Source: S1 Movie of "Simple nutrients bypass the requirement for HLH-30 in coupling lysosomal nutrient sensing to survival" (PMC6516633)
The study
The authors starve newly hatched first-larval-stage (L1) C. elegans, then refeed them, and test what the transcription factor HLH-30 (the worm ortholog of mammalian TFEB/MiT/TFE) and lysosomal nutrient sensing do in survival. Eggs hatch in nutrient-free M9 salt solution at 20 °C; after set times, samples are placed on agar (NGM) dishes seeded with E. coli OP50 and scored by eye. A worm counts as alive if it moves spontaneously.

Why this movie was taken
It shows the wild-type (N2) control at the L1 stage after 33 hours of starvation; companion movies show refed worms and hlh-30 mutants. Single panel, transmitted light, Leica M80 stereomicroscope (1.25x objective, IC80 HD camera); no fluorescent marker, labels, clock or scale bar. Frame interval and playback speed are not stated; many frames are duplicates. The paper does not say explicitly what surface the filmed worms are on; it is probably an agar dish.

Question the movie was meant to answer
Do wild-type L1 larvae move spontaneously after 33 hours without food, and if so, how?

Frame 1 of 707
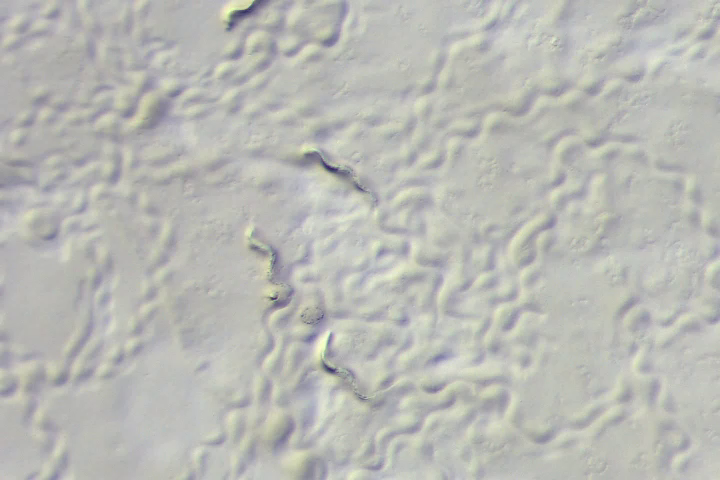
These are newly hatched wild-type L1 larvae that have lived for 33 hours on what their mothers packed into the egg. From other work, hatching without food puts L1s into developmental arrest: insulin signalling falls, blast cells stay quiescent, and autophagy and lysosomal fat breakdown, promoted partly by HLH-30, help pay for survival. Nerve and muscle stay in service: the motor circuit built in the embryo makes dorsal and ventral body-wall muscle shorten in turn, so that bends travel along the body and push against the surface. The movie asks whether that circuit still runs spontaneously at this stage, which is how the authors score a worm as alive.

Three larvae lie near the centre and part of a fourth at the edge of the field, all slender and held in shallow S-bends rather than rod-straight, which suggests muscle tone but doesn't prove life. Wavy grooves cross the soft surface, probably agar, recording earlier crawling by these larvae or others. One groove meets the tapered end, probably the tail, of the lowest larva, as if it had been advancing blunt end first. The granular oval body between the larvae could be an unhatched egg or debris. A single frame can't show who is moving now.

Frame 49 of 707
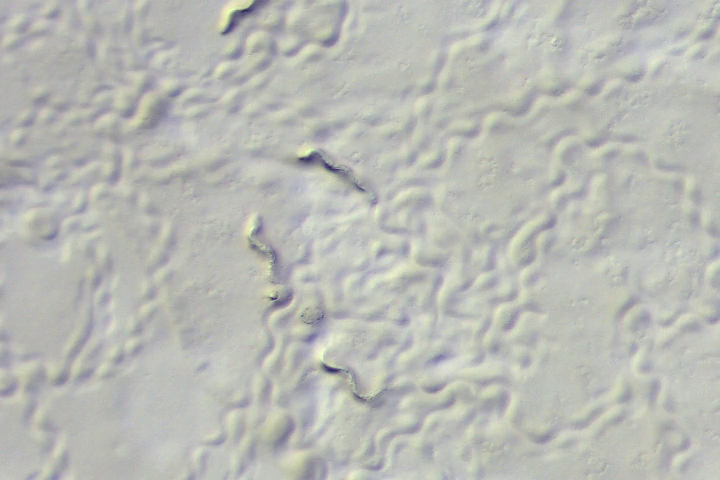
The lowest larva is backing up while its neighbour crawls forward. The lowest larva's trunk slides back by about a tenth of a body length, its blunt front end, probably the head, withdraws rather further, and its rear slides into the groove behind it and bends more deeply. The middle larva travels about as far the other way: its front extends as its thin rear is drawn out of the groove that curves round a small dark spot. The upper larva inches forward, and the edge larva's tip extends slightly. With no visible prod, this is spontaneous movement after 33 hours unfed, and the body wall still generates propulsive bends.

From other work, AVA interneurons and A-type motor neurons drive reversal, while AVB and B-type neurons drive forward crawling, so these two larvae are probably in opposite command states. The L1 does this with only three of the adult's eight ventral cord motor neuron classes (PMC3240509). Its excitatory ones contact only dorsal muscle, and premotor interneurons are thought to excite ventral muscle extrasynaptically. The ventral motor neurons come from blast cells that starvation arrest holds undivided. Why the lowest larva reversed isn't visible.

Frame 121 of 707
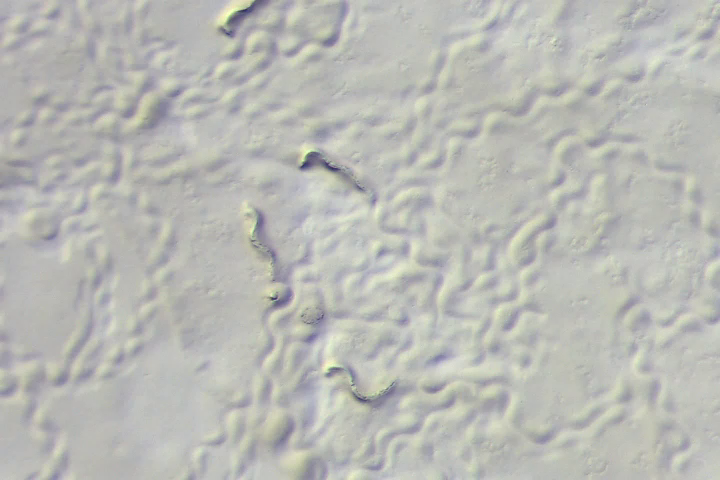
The lowest larva finishes its reversal as its neighbour keeps crawling forward. Its trunk backs by about another seventh of a body length, then slows and stops by the end, while its head withdraws from its imprint and hooks sideways late on. The mid-body bends stay nearly fixed on the surface as the body slides through them, so relative to the animal the wave runs tail to head with little slip. That takes sustained, coordinated muscle contraction, not a twitch, and fits a maintained reversal state.

The middle larva moves ahead by about an eighth of a body length. Its bends flatten, its head advances, and its tail is drawn clear of the groove around the dark spot. The spot doesn't move with it, so the spot is debris rather than tail. Its wave runs the opposite way to its neighbour's at the same moment, so forward and reverse programs both survive starvation here.

The upper larva flexes its head more sharply while its trunk inches forward by only a few per cent, and the edge larva's tip folds into a hook. From other work, head motor neurons such as RMD and SMD, born in the embryo, can bend the head separately from the trunk. None of this reveals remaining energy stores.

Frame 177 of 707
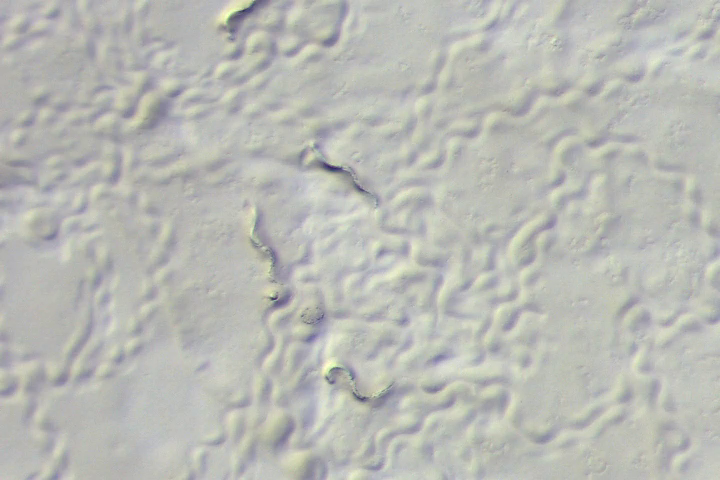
Three larvae change direction within this interval, in different senses. The lowest larva has switched from reversing to slow forward drive: its tail, which had been pushing backward, draws in by about a twentieth of a body length while its head hook deepens into a nearly half-circle curl. From other work, worms often follow a reversal with a sharp turn, using head motor neurons such as SMD and RIV. This lets a larva search in a new direction, though food-seeking is only one explanation here.

The other two do the opposite. The upper larva backs up by about a tenth of its length in the middle of the interval, then stops; its head leaves a curved imprint and swings to the other side. The middle larva creeps forward until about halfway, then reverses by about a tenth, and its tail slides back toward the groove beside the debris spot as its head shifts sideways. AVA and A-type neurons have probably taken over in both.

The edge larva's hooked tip bends further. The upper larva starts backing before the middle one, while the lowest moves forward, so each larva's own motor circuit probably drives these switches, rather than one shared jolt.

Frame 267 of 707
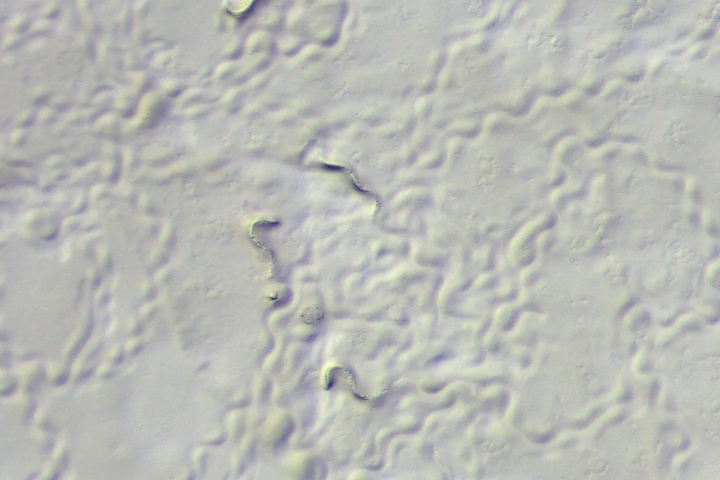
The lowest larva's turn passes into forward drive, which supports the earlier guess. Its curled head opens and noses ahead as its trunk moves by about a fifteenth of a body length, mostly early on, through nearly the same arch. From other work, AVB and B-type neurons would probably be taking over from the reversal circuit.

The middle larva goes through the same order. It backs a little further at first, then turns its head from nearly straight ahead into a sideways hook of at least a right angle while its trunk crawls forward by about a seventh of a body length, roughly regaining the ground it lost. Its tail is again drawn out of the groove, so this is a reversal followed by a turn with propulsion, not head bending alone. It then stops and holds the hook, which may need sustained muscle activity, though friction and surface tension could help.

The upper larva pauses, then from about the middle of the interval backs up again by roughly a tenth of a body length, its tail sliding along the groove behind it as its head leaves the imprint. The edge larva's visible end straightens, withdraws and then curls back the other way. Starved larvae thus alternate pauses with short bouts of movement, but pauses alone don't show energy shortage.

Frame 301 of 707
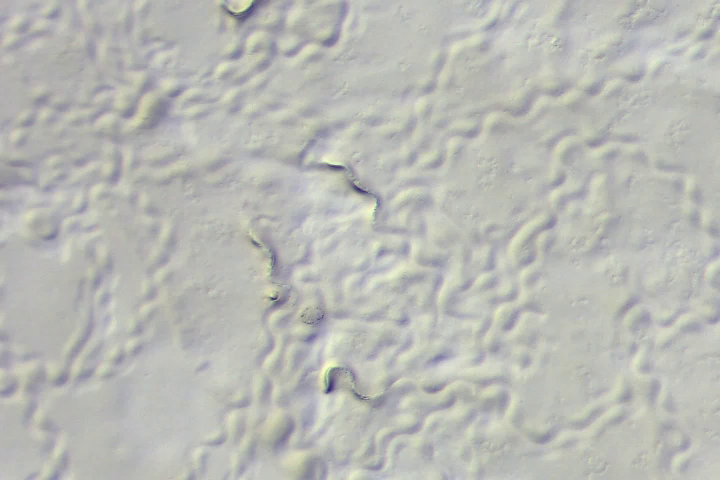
The middle larva has switched from holding its head hook to reversing. Its head retraces the bend, leaving an empty hook-shaped imprint, and by the end its body has withdrawn by roughly a quarter of its length. The withdrawal follows the body's own curve, so the head is being pulled back along its path rather than swung open by steering muscles. The trunk keeps much the same bends, and the rear slides back into the groove round the debris spot.

This is its second reversal, and it is faster than its forward crawling, covering in about thirty frames what forward crawling took about four times as long to cover early in the movie. AVA and A-type motor neurons probably drive it; the trigger isn't visible. From other work, reversals in fed worms are often brief and brisk, so an unfed larva still has force available for this.

The upper larva is reversing at the same time, continuing the bout it began earlier and slipping back by about another twelfth of a body length. The lowest larva creeps forward, its tail drawing in while its head advances only slightly, so the three are still not in step. The edge larva hardly changes.

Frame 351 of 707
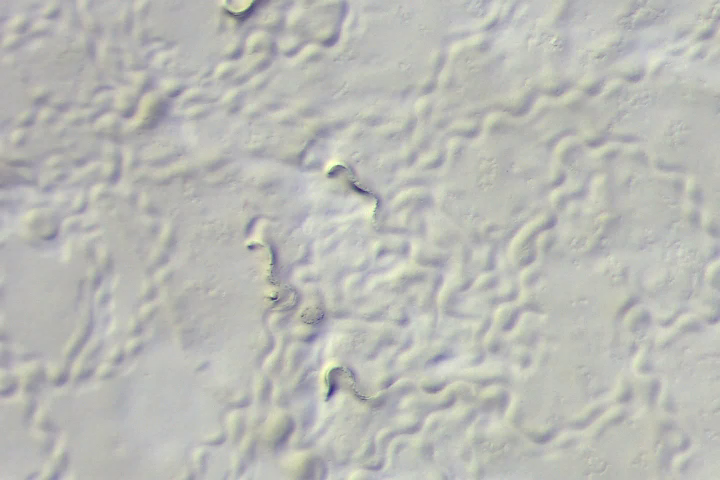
The middle larva's reversal is running down into a reorientation. Its head withdraws further from the hook-shaped imprint, most clearly in the first half of the interval, while its rear forms a clearer curve around the debris spot. Late on, the trunk nearly stops and the head bends sharply sideways, probably because head motor neurons are steering as reversal drive fades.

The upper larva shows a similar order: it backs up slightly early on, then largely stays in place with its head held in a tighter curl. Together with the lowest larva's earlier turn, this suggests that the link between reversal and head bending, known from fed worms, persists after 33 hours without food.

The lowest larva briefly curls its head inward, then straightens it and noses ahead as its tail draws in slightly. That fits slow forward drive with head sweeps superimposed. The edge larva shows no clear movement.

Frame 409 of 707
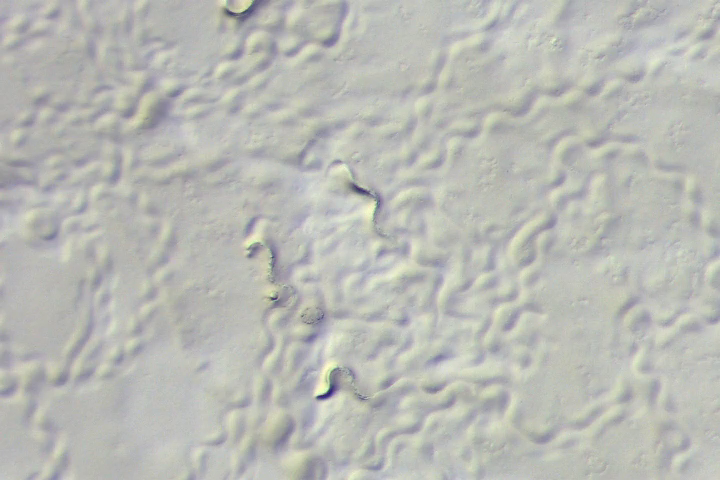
The upper larva has gone back into reverse. From about a third of the way through, its head is drawn out of its curl, leaving a thin curved imprint, while its tail slides roughly a sixth of a body length further along the groove behind it. The head follows its own bend instead of swinging open, so the trunk is probably pulling it back under renewed AVA and A-type motor neuron drive. Its curl thus led to more backing, not a forward turn, which weakens my earlier reading of it as the turn that follows a reversal.

The middle larva has begun to creep forward. Its trunk and tail advance by about a sixteenth of a body length through the same bend while its head tip curls back more tightly late on, so forward drive probably starts before the turn is complete.

The lowest larva sweeps its head outward, mostly early on, then holds the bend while its trunk and tail almost stop. Its slow forward crawl has paused, and head motor neurons are probably steering alone. The edge larva shows no clear movement. Unfed L1s therefore still run trunk propulsion and head bending separately, in irregular bouts.

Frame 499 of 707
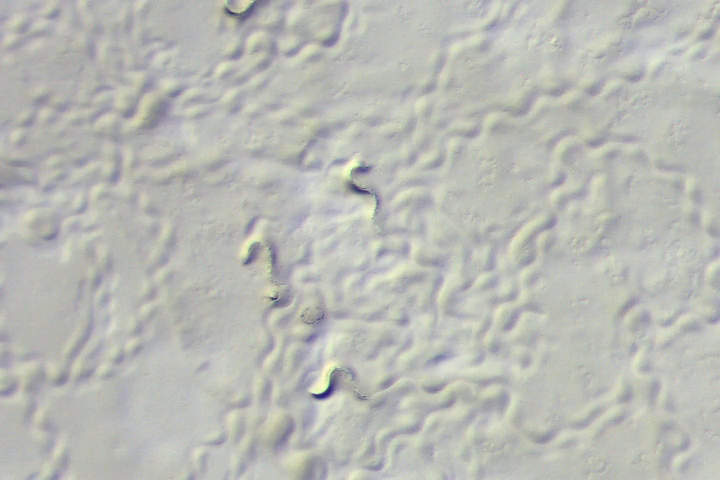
The upper larva has ended its reversal and is turning. Its head first uncurls from the side where it had been held, then progressively hooks to the opposite side, while its tail, which had been sliding backward, draws in by roughly a tenth of a body length. The tail's change of direction suggests forward drive is replacing reversal, probably as AVB and B-type motor neurons take over while SMD or RIV neurons steer the head. This larva therefore does follow reversal with a turn, only after an extra bout of backing.

The middle larva makes a similar but weaker change: its tightly curled head tip opens and noses along the hook, and the rear curve beyond the dark spot fades, probably because the tail is drawn forward out of it.

The lowest larva sweeps its head outward, back, then outward again with almost no trunk travel. Repeated bending in both directions means its head muscles are being actively driven, not passively holding a pose. The edge larva shifts only slightly.

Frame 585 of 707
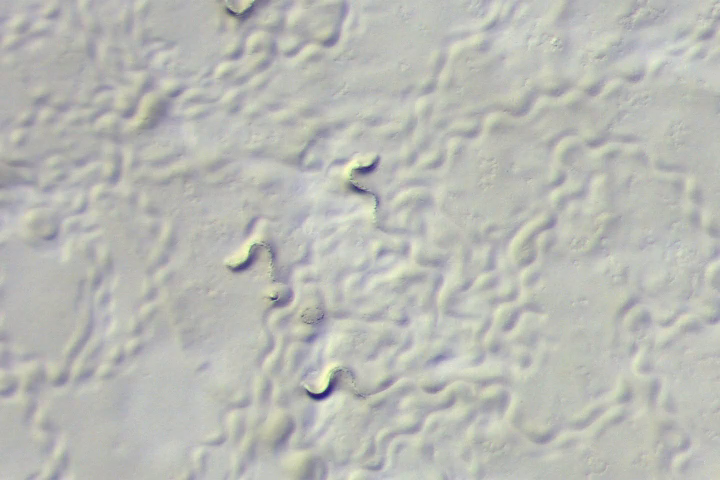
All three fully visible larvae are now crawling forward. The middle larva's head opens out of the hook and pushes onto fresh surface while its trunk travels by about a sixth of a body length, faster in the first half of the interval than the second. The arch behind the head stays in place as the front advances, so the body is feeding through a fixed bend, probably under AVB and B-type motor neuron drive. The earlier guess that its tail was being drawn forward gains support.

The upper larva also continues forward, about half as fast: its head extends and lifts out of its curl, while its tail draws in and leaves an empty groove behind it. This strengthens the reading of a reversal, turn and forward sequence.

The lowest larva has come out of its pause. Its head straightens outward, then curls back the other way, while its trunk slides through the same arch by about a twelfth of a body length and its tail draws in, so its head sweeps now ride on real propulsion. The edge larva shows no clear movement. The three resume forward travel at different times, which argues against a shared trigger.

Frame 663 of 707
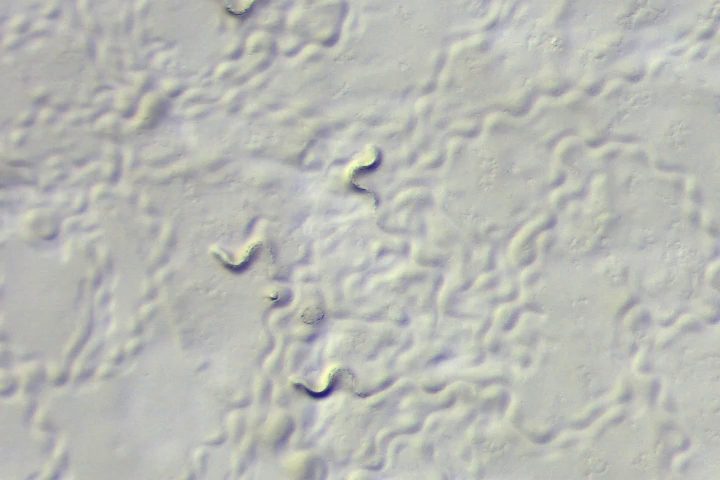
The middle larva is now in sustained forward crawling. Its head swings to the opposite side and then extends, adding a new bend at the front, while the older bends stay almost fixed on the surface and the body slides through them by nearly a fifth of a body length. The tail draws away from the debris spot, leaving an empty groove, so this is whole-body travel rather than just head unbending. Relative to the animal the wave runs head to tail, the opposite of the reversal pattern, as expected if B-type motor neurons are passing each head bend back along the trunk.

The upper larva crawls forward the same way but more slowly: its head curves into a fresh bend while its trunk and tail advance by rather less than a tenth of a body length.

The lowest larva moves at about the same pace as the upper one. It keeps its head curled until late, then straightens it outward, but throughout its trunk slides steadily through the fixed arch and its tail draws in, so steering and forward drive run together. The edge larva shows no clear movement, which alone doesn't show it is dead.

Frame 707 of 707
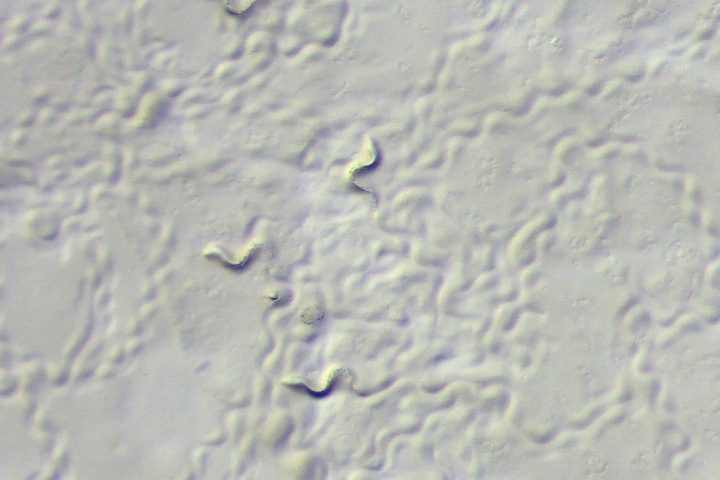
All three fully visible larvae end the movie crawling forward. The middle larva slows: its head noses ahead and starts a slight new bend, while its trunk advances by only about a twenty-fifth of a body length through bends that hold their place. The lowest larva advances about as far in its trunk, its head extending straight ahead of it. The upper larva's head opens out of its curl and points ahead while its trunk and tail advance by about a sixteenth of a body length, leaving more empty groove, so this is travel as well as head unbending.

Across the movie, three unfed larvae reversed, reoriented and crawled forward without visible prodding, and the edge larva moved early on, so all four meet the authors' criterion for being alive. Nerve-muscle function therefore persists at 33 hours, but without a time scale or fed control, the movie can't show whether starvation slowed it, or test HLH-30's role.

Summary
These arrested L1 larvae live on maternal stores while their body-wall muscle bends them against the surface. From other work, AVA and A-type motor neurons drive reversal, AVB and B-type neurons drive forward crawling, and head motor neurons steer; none was recorded here. Times are frame numbers, because playback speed is unknown.

The lowest larva reversed by about a quarter of a body length until about frame 115, curled its head by 177, and then crept forward to the end, nearly pausing around 370–490 while its head swept from side to side. The middle larva crawled forward until about 145, reversed briefly until about 192, crawled forward again while hooking its head, reversed by about three tenths of a body length between about 272 and 335, and then crawled forward to the end. The upper larva inched forward, backed up in three bouts (about 133–163, 225–305 and 370–430) with pauses between them, then turned and crawled forward to the end. The edge larva's visible end bent, withdrew and curled back by 267, with little clear movement after 301. Body bends stayed nearly fixed on the surface as trunks slid through them, so muscle contraction along the body was coordinated.

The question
Yes. Wild-type L1s move spontaneously after 33 hours without food, by slow intermittent undulation with reversals, head bending, turns and forward crawling. The clearest evidence is the lowest larva's reversal and curl (frames 1–177), the middle larva's second reversal (272–335) and its forward travel away from the stationary debris spot (499–707). The upper larva's switch from reversal to turning and forward movement (370–663) adds support. No prod is visible. Some reversals overlap in time, but they start at different frames and neighbours often move in opposite directions, which argues against a shared disturbance.

The movie answers clearly for these animals, but only four are seen, one only partly. It cannot show survival rate, any slowing relative to fed larvae, or HLH-30's role.

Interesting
First, the three fully visible larvae made six reversals, and each ended with the head bending to a new posture. Four led into forward crawling; two of the upper larva's led to a pause and more backing. The reversal-to-turn link may therefore work with the embryonic motor circuit alone, when only three of the adult's eight ventral cord motor neuron classes exist (PMC3240509). I am fairly sure of the sequence, not of its neurons. Calcium imaging of AVA, AVB, SMD and RIV, with silencing of each, would test it.

Second, each larva reversed about two to four times faster than it crawled forward, so slow forward crawling doesn't mean that the muscle had reached its limit. Net travel was small: the upper larva ended about where it began, the lowest about a fifth of a body length ahead and the middle less than half or so. This could be local search or a saving of propulsive effort; the second is a guess. Tracking fed and starved L1s over many hours on the same surface, with a time scale and with ATP or fat measured, could separate these.

Third, the edge larva became still after moving early. Other work shows that quiescence during L1 arrest is a sleep state induced by the RIS neuron (PMC6264389), but this larva's body is mostly hidden, so confidence is low. Longer full-body imaging, arousal tests and RIS imaging could distinguish sleep, pausing and decline.

